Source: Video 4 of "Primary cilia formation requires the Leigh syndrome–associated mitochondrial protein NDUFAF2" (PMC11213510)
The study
The authors ask whether NDUFAF2, an assembly factor of mitochondrial complex I, has a role in cilia. They use cultured human cells, patient fibroblasts and zebrafish. In the fish, morpholinos injected at the one-cell stage reduce ndufaf2, and some embryos also receive NDUFAF2 wild-type mRNA.

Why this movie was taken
Videos 1-4 are cited together with the description of whole zebrafish larvae, where body shape, eyes and heart were examined. The matching figure has four groups at 5 days post-fertilization: control morpholino, ndufaf2 morpholino, p53 morpholino, and ndufaf2 morpholino plus NDUFAF2 wild-type mRNA. The caption gives only the video number and the frames carry no label, so the group shown is unsure; by figure order it could be the last, and the age is probably 5 days. It is a single transmitted-light view of one larva, with no fluorescent marker. Many frames are repeats. No clock or scale is given.

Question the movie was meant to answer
What do the body and heart of this living larva look like, and how does the heart move, for comparison with the other groups?

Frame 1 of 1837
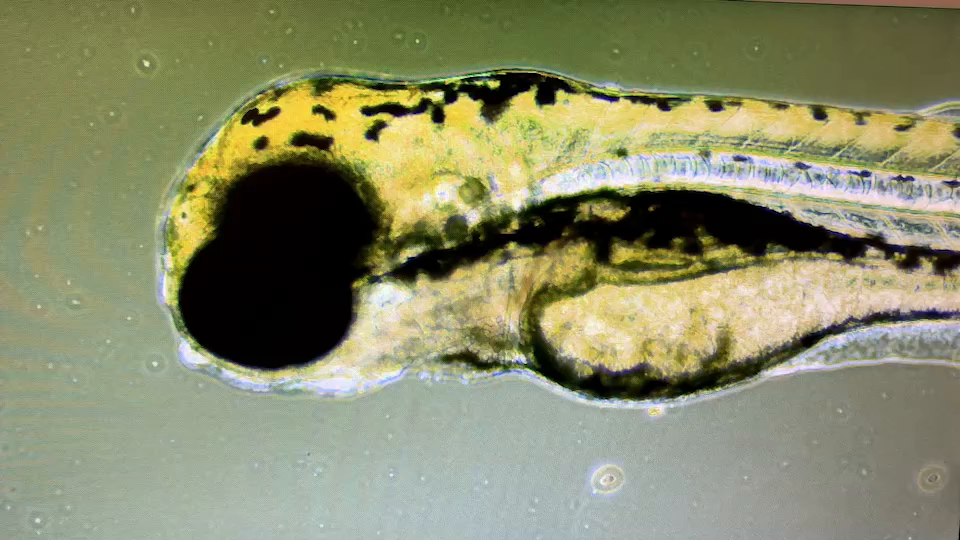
This is a living zebrafish larva in side view, probably about 5 days old, with its organs readable through transparent tissue because melanin, yolk and cell boundaries absorb or scatter light. The heart lies under the throat, between the eyes and the yolk. In healthy larvae, an atrium fills and empties into a ventricle two to three times a second, driven by pacemaker cells and powered largely by mitochondrial ATP. NDUFAF2 helps assemble complex I, so losing it could weaken the heart muscle directly; if it also serves cilia, body axis, eyes and heart form could suffer, as in other ciliary mutants. The experiment compares these features between groups, and this larva's group is not certain.

Here the larva looks well formed. Both eyes are large and densely pigmented, overlapping because the body is slightly rolled, and the ear behind them holds rounded otoliths. The notochord's vacuolated cells keep the visible trunk straight beneath orderly muscle segments, while melanophores line the back and the roof of the gut cavity. Yolk remains in the belly. The pericardial region is not obviously ballooned, which argues against severe oedema. A single frame cannot show whether, or how well, the heart beats.

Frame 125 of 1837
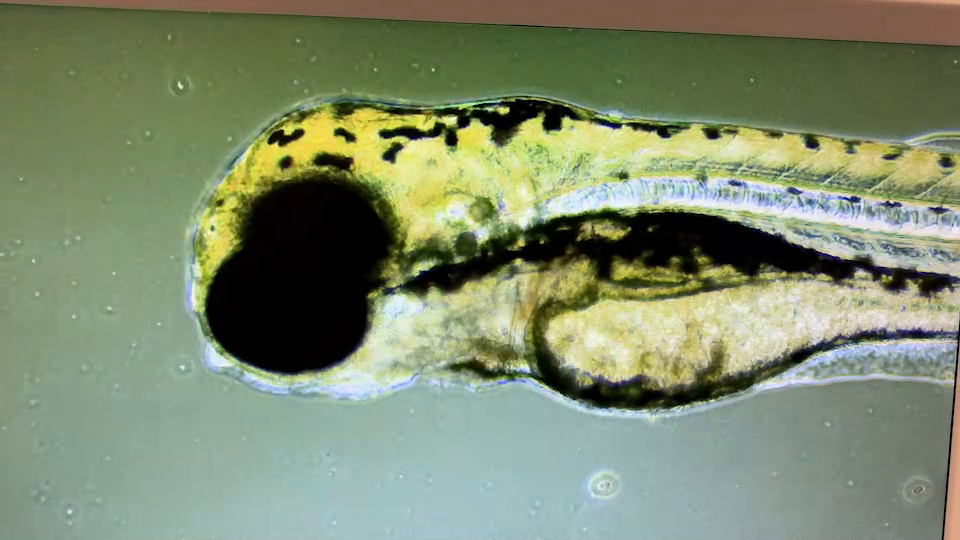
The heart is beating: about ten cycles pass in this stretch, one every 13 frames or so. Just ahead of the yolk a patch darkens and takes on the tint of haemoglobin as red cells fill it, while a second patch beside the ventral pigment under the throat clears, and then the two swap. By position the upper, inlet-side patch is probably the atrium and the lower one the ventricle, and their alternation is what one expects when the atrium empties into the ventricle. The steadier tinted band against the front of the yolk probably marks the inflow veins. Chamber outlines are too soft to trace, so rhythm can be read but stroke volume cannot.

The rest of the larva holds still, with no tail bend or jaw movement, so the fish is probably anaesthetised. Tricaine, the usual choice, acts mainly on the sodium channels that nerves need, and at normal doses leaves the embryonic heart beating (PMC4121177).

The pericardium shows no ballooning. The sizeable yolk and lack of a clearly inflated swim bladder suggest a larva younger than 5 days or somewhat delayed, though pigment may hide the bladder.

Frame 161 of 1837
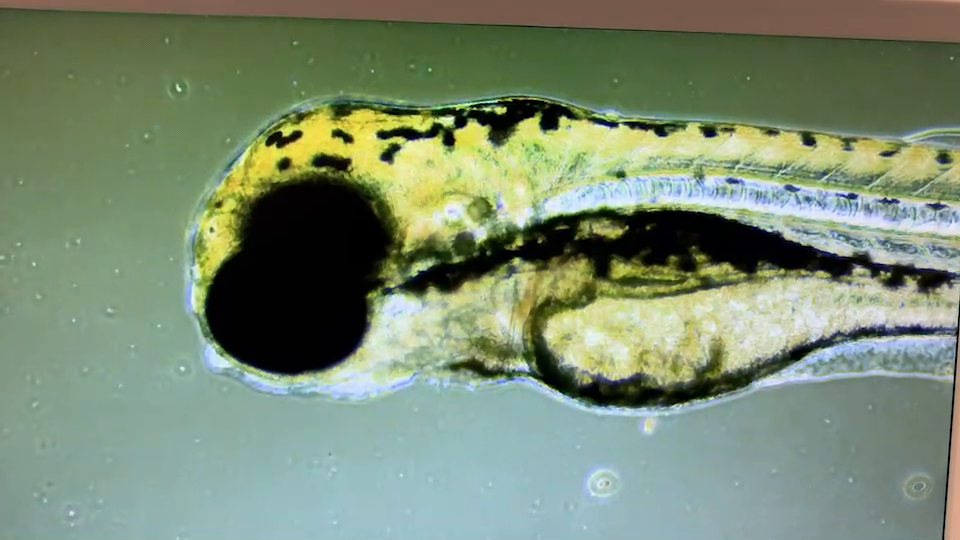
The heart goes on pumping while the body rests: about three more cycles pass, the probable atrium and ventricle darkening with blood in turn. The tinted band at the front of the yolk hardly follows the beat, as expected of veins that stay filled.

The digestive organs hold their shape. Between the yolk and the pigmented roof of the body cavity, the gut is visible as a folded tube with a narrow lumen, and its lower wall does not shift. In anaesthetised larvae at 5 days, the intestinal bulb contracts about twice a minute (PMC11602112), so a quiet gut over three heartbeats says little about its muscle or nerves.

The rounded tissue between the gut and the front of the yolk is probably liver or foregut, and it too is unchanged. The yolk does not visibly shrink, as expected, because its lipid is used over hours to days.

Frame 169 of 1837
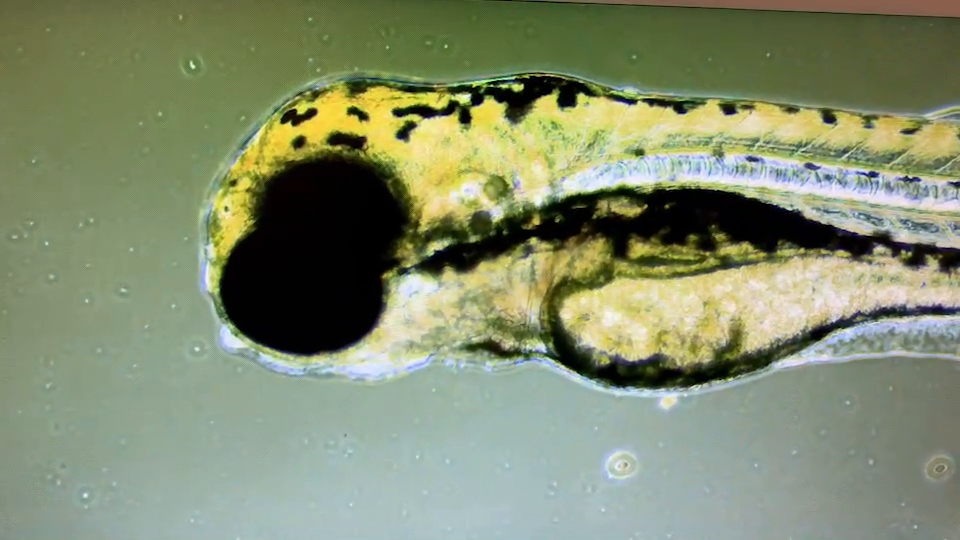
The heart passes through a little over half a beat here. The probable atrium is nearly clear of blood at first, then darkens and takes on a strong haemoglobin tint, so it is filling. The probable ventricle under the throat is darker midway and pale at the end, so it empties toward the gills as the atrium refills. This is the ordinary alternation of the two chambers, caught in detail because these moments are only a few frames apart.

The tinted band against the yolk is a poorer guide: its tone shifts with that of yolk and throat, so it follows the camera's colour balance more than the flow of blood.

The gut folds, yolk and notochord keep their shapes, and the larva is only carried across the view with its surroundings. It makes no swimming movement of its own.

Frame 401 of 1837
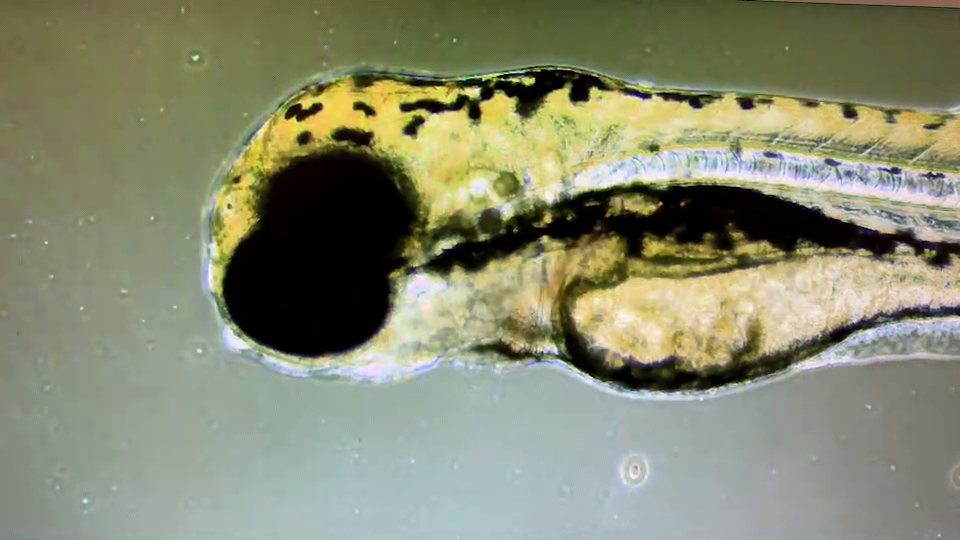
The heart keeps an even rhythm through about 18 beats, the probable atrium and ventricle filling and emptying in alternation with no dropped beat. The period stays close to 13 frames, so the pacemaker and the conduction from atrium to ventricle are working regularly. At 30 frames per second this would be about 2.3 beats per second, or near 140 per minute, at the low end of the 135-230 reported at 5 days (PMC2291041), but the true frame rate is not given. The tinted band in front of the yolk changes far less with the beat, which suits an inflow vein that is never drained.

The rest of the larva is unchanged. Its gut folds keep their spacing and lumen, giving no sign of a peristaltic wave, and the trunk makes no bend. The pericardium is still not swollen, so no fluid is visibly building up around the heart, as often happens when fish hearts fail over hours to days.

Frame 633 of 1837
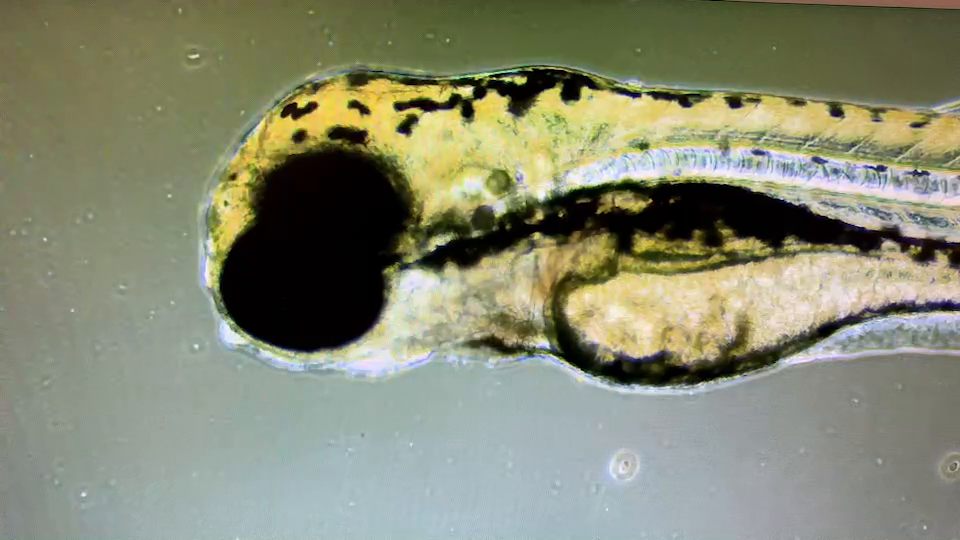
The heart beats on steadily, with about 18 more cycles and the two chambers still alternating. Equal numbers of atrial and ventricular fillings mean that each atrial beat reaches the ventricle, with no sign of conduction block. The front edge of the yolk also shifts very slightly with each beat, probably tugged by the contracting heart next to it.

The body plan holds steady. The visible notochord stays straight, apart from its gentle arch behind the head. In other zebrafish, defects in motile cilia often curl the body downward and swell the pronephric tubules into cysts behind the ear. Neither is obvious here, but the tail is out of view and pigment could hide a small cyst. This argues against a severe ciliary defect of that kind; it does not test primary cilia in general.

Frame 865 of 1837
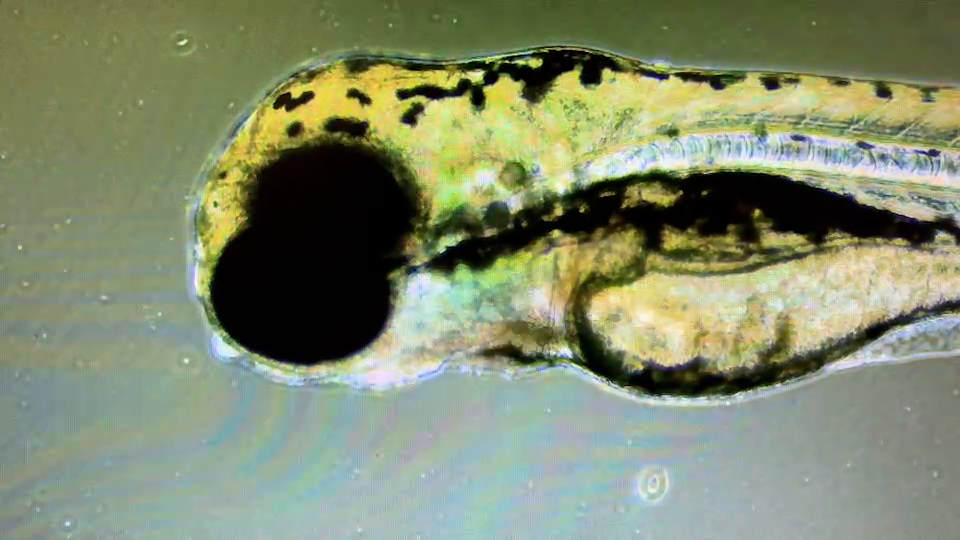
The gut makes its first visible movement: the lower wall of its middle part slowly bulges toward the yolk, while the pigment on its roof is pushed apart, and the bulge is greatest near the end of this stretch. Its tailward part peaks earlier, about four heartbeats before its headward part, so it may be a slow wave of wall muscle travelling headward, or gut contents shifting. In other larvae the anterior intestine shows mainly such headward waves (PMC11611181). The heart meanwhile beats about 18 times without a pause.

Early on, the whole larva also rolls slightly within four frames, deepening the notch between the eyes, and largely settles over the next few beats. A brief muscle twitch could do this, as could a nudge; no trunk bend is seen.

The melanophores on the head and back keep their outlines and spacing. In zebrafish, these cells gather or spread melanosomes along microtubules in response to light or hormones, and knockdown of several Bardet-Biedl ciliary genes slows the gathering (PMC2841623). Nothing here triggers that response, so it is not tested.

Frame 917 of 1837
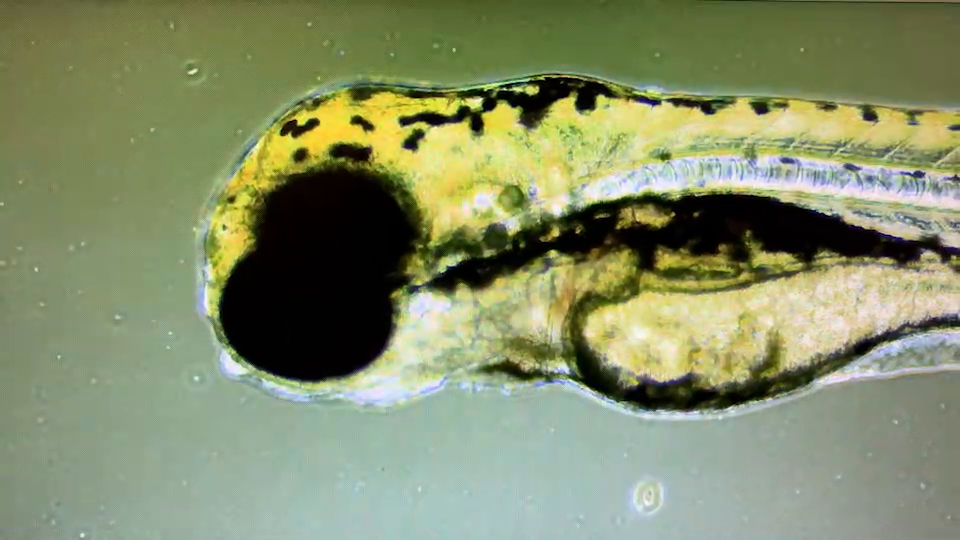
The gut wall begins to draw back from the yolk, so the slow bulge of the middle gut is passing off after its peak. A relaxing or emptying segment would do this, and the notochord and yolk beside it move much less. The heart adds about four regular beats, atrium and ventricle alternating as before. The coloured patches over the throat fade together with the fringes in the surrounding water, so they were not blood or tissue.

With the throat and ear clearer, two rounded bodies stand out behind the eyes, probably otoliths, though the rolled body could overlap parts of both ears. In zebrafish, each ear normally starts with two otoliths, seeded when precursor particles stick to the tether cells' kinocilia; ciliary defects can change their number or position. Their presence fits a largely normal early ear, but this view cannot give a reliable count or test cilia directly.

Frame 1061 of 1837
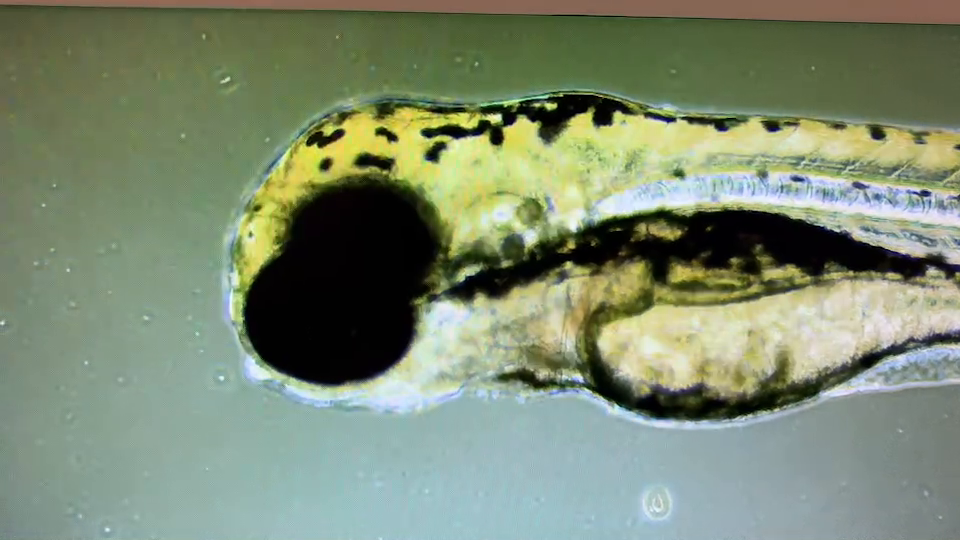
The gut completes most of its recovery: the bulge of its lower wall shrinks to about a third of its peak height, which fits one slow contraction cycle ending rather than a lasting change of shape. The heart delivers about eleven beats at the same pace, with full alternation of its chambers. The eyes keep the same overlap and the jaw and trunk are still, as expected if an anaesthetic blocks swimming while gut and heart muscle keep working.

The eyes are large and filled with melanin, so the optic cups grew and their pigment epithelium matured without obvious microphthalmia. That melanin also hides the retina. In zebrafish, photoreceptor outer segments are modified primary cilia, packed with opsin and supported by mitochondria crowded in the neighbouring inner segment. A defect in NDUFAF2 could therefore affect them through either route, but normal-looking eyes from outside cannot show whether these cells are intact or the larva can see.

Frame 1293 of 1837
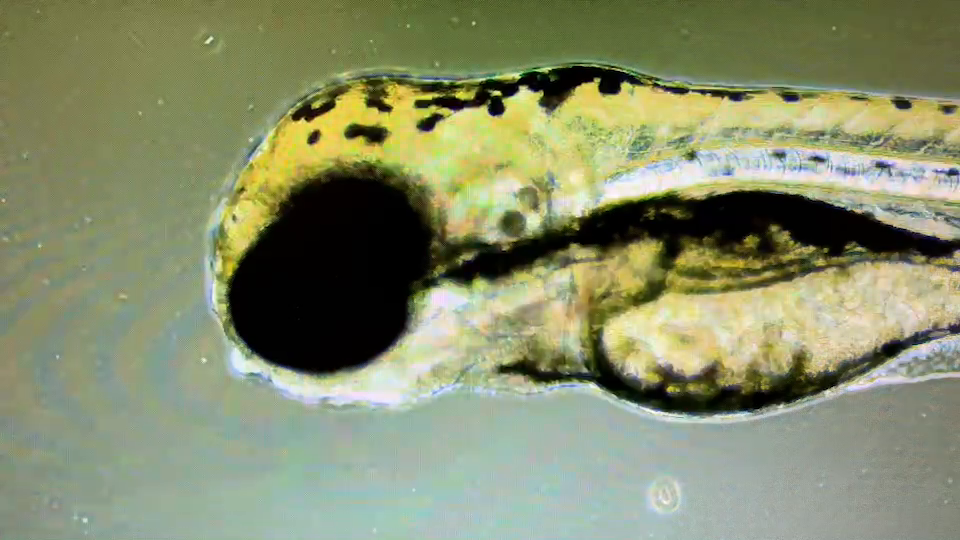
The larva rolls about its long axis, its clearest change of posture so far. The notch between the two eyes disappears as they line up, the head melanophores shift toward the back, and the pigment cells along the trunk take new positions against the notochord. The turn starts at once but takes about 40 frames, roughly three heartbeats, and then nearly stops. A single twitch of zebrafish muscle would be over much sooner, so a passive turn in moving water, by handling or by resettling seems more likely, with the tail hidden from view.

The heart beats through the roll, about 17 times in this stretch, without skipping. The swing in darkness of both chambers falls to about half, because blood is now seen through different tissue; this need not mean weaker pumping. The period is slightly longer, about 13.3 frames.

The gut folds look different at the same step and then stay fixed, which fits a new viewing angle rather than peristalsis. The two probable otoliths separate more clearly from surrounding tissue, but may still belong to different ears.

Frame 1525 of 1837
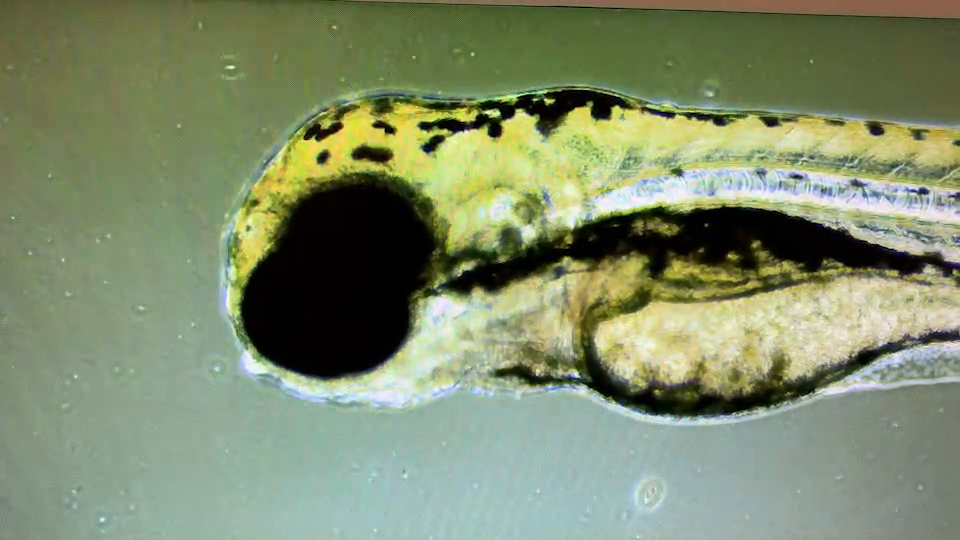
The larva turns back from its roll, slowly at first and then in a small step over about 16 frames near frame 1435. A shallow notch returns between the eyes, and more than half of the lost eye separation is regained by the end. The trunk does not bend. A speck drifts headward along the back, showing a local current, but it appears only after the step, so it cannot have been what nudged the fish. Slow settling under gravity probably explains the gradual part; the step could be a weak twitch or an outside disturbance.

The heart adds about 17 even beats, with its chambers alternating. The beat period is now about 4% longer than at the start, a drift that could come from cooling or anaesthetic.

Oblique boundaries between the dorsal muscle segments are clearer, suggesting orderly myotomes. In zebrafish, slow muscle fibres need Hedgehog signalling, which cilia help transmit; strong loss can make the segments U-shaped instead of chevron-shaped. Only part of each segment shows here, so this argues weakly against such a defect.

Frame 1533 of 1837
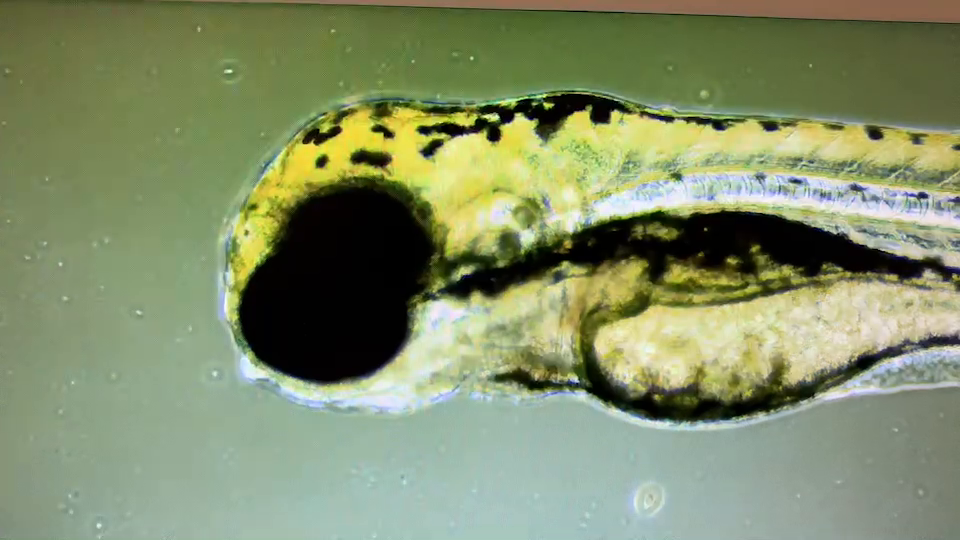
The heart passes blood from atrium to ventricle. At first the probable atrium just ahead of the tinted band is dark with red cells and the ventricle under the throat is pale. Four frames later the atrium has cleared and the ventricle has darkened, and by the end the atrium is starting to refill while the ventricle is still full. This covers a little over half of one cycle and shows atrial contraction loading the ventricle. The tone of the band against the yolk drifts with the filmed screen and adds nothing.

The rest of the larva is still: eyes, muscle segments, notochord, gut folds and yolk shift together with the view. The speck along the back drifts a little farther headward but more slowly, so the local current is fading and has not rolled the body again.

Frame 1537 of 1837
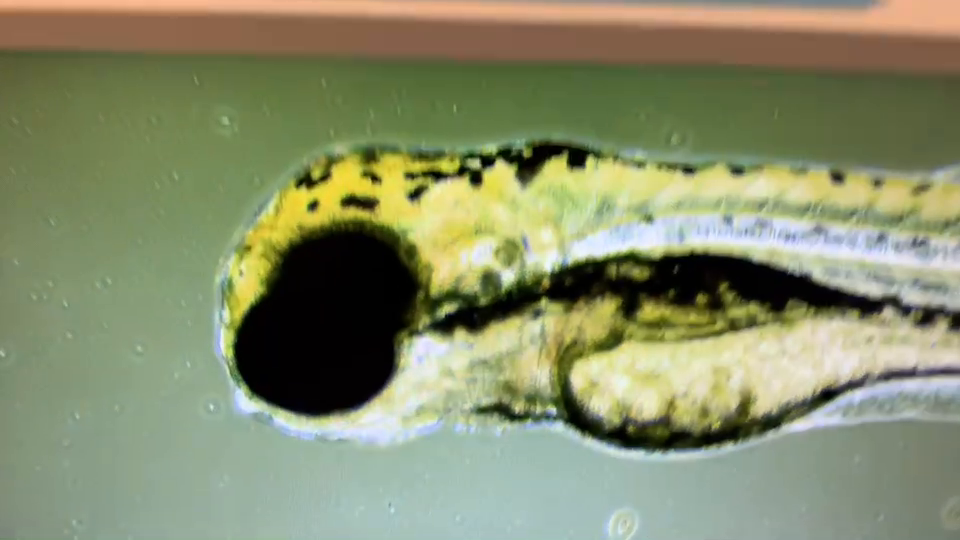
The ventricle probably empties here: the patch under the throat, dark with blood at the previous moment, turns pale and loses its haemoglobin tint, while the probable atrium takes on more. That is the half-beat expected after the atrium has loaded the ventricle, though motion blur exaggerates the paling and this step alone would be weak evidence.

The larva did nothing else visible of its own. Its eyes, muscle segments, gut folds and yolk keep their arrangement while the whole view shifts and shrinks, and the edge of the monitor swings in, so this is camera movement and not swimming or a second roll. The speck along the back keeps its place relative to the fish, so the current has slackened. The notochord's vacuolated cells lose their sharp boundaries only through blur, so this says nothing about their integrity.

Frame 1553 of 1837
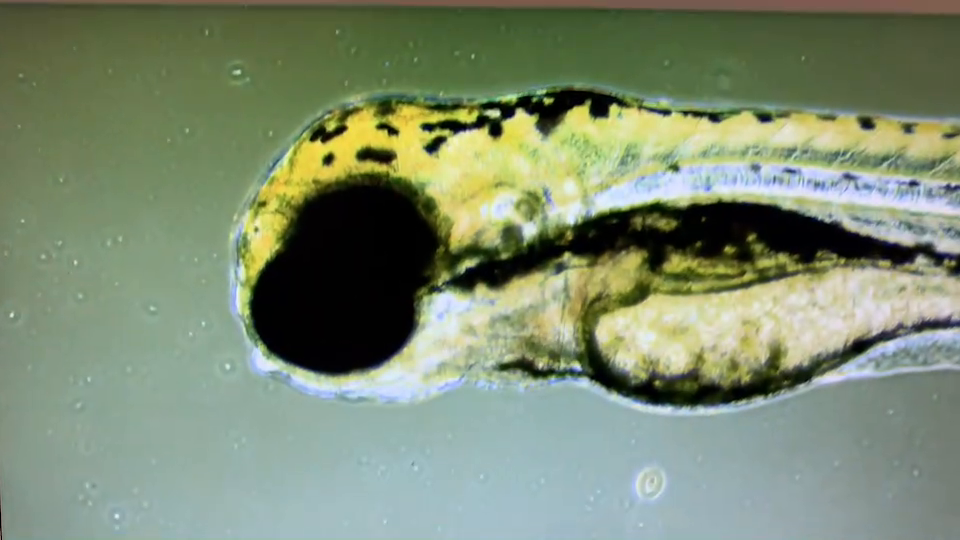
The heart completes a little more than one beat: the ventricle under the throat is pale at first, dark with blood about midway as the atrium clears, and pale again at the end. Blood has therefore entered and left it once within these few frames.

The larva otherwise remains at rest, and its notochord still works as a stiff, water-filled rod. The fine cross-boundaries between its vacuolated cells sharpen again as the camera refocuses, so their earlier loss was indeed blur. In zebrafish, fluid-filled vacuoles pressing on the surrounding sheath lengthen and straighten the body axis, and losing them shortens or kinks it. The even spacing of these boundaries and the smooth trunk fit an intact axis in the part that can be seen.

The liver or foregut, gut folds and yolk only shift with the view. The speck along the back now seems to slip slightly tailward relative to the fish, which weakens the earlier suggestion of a steady headward current.

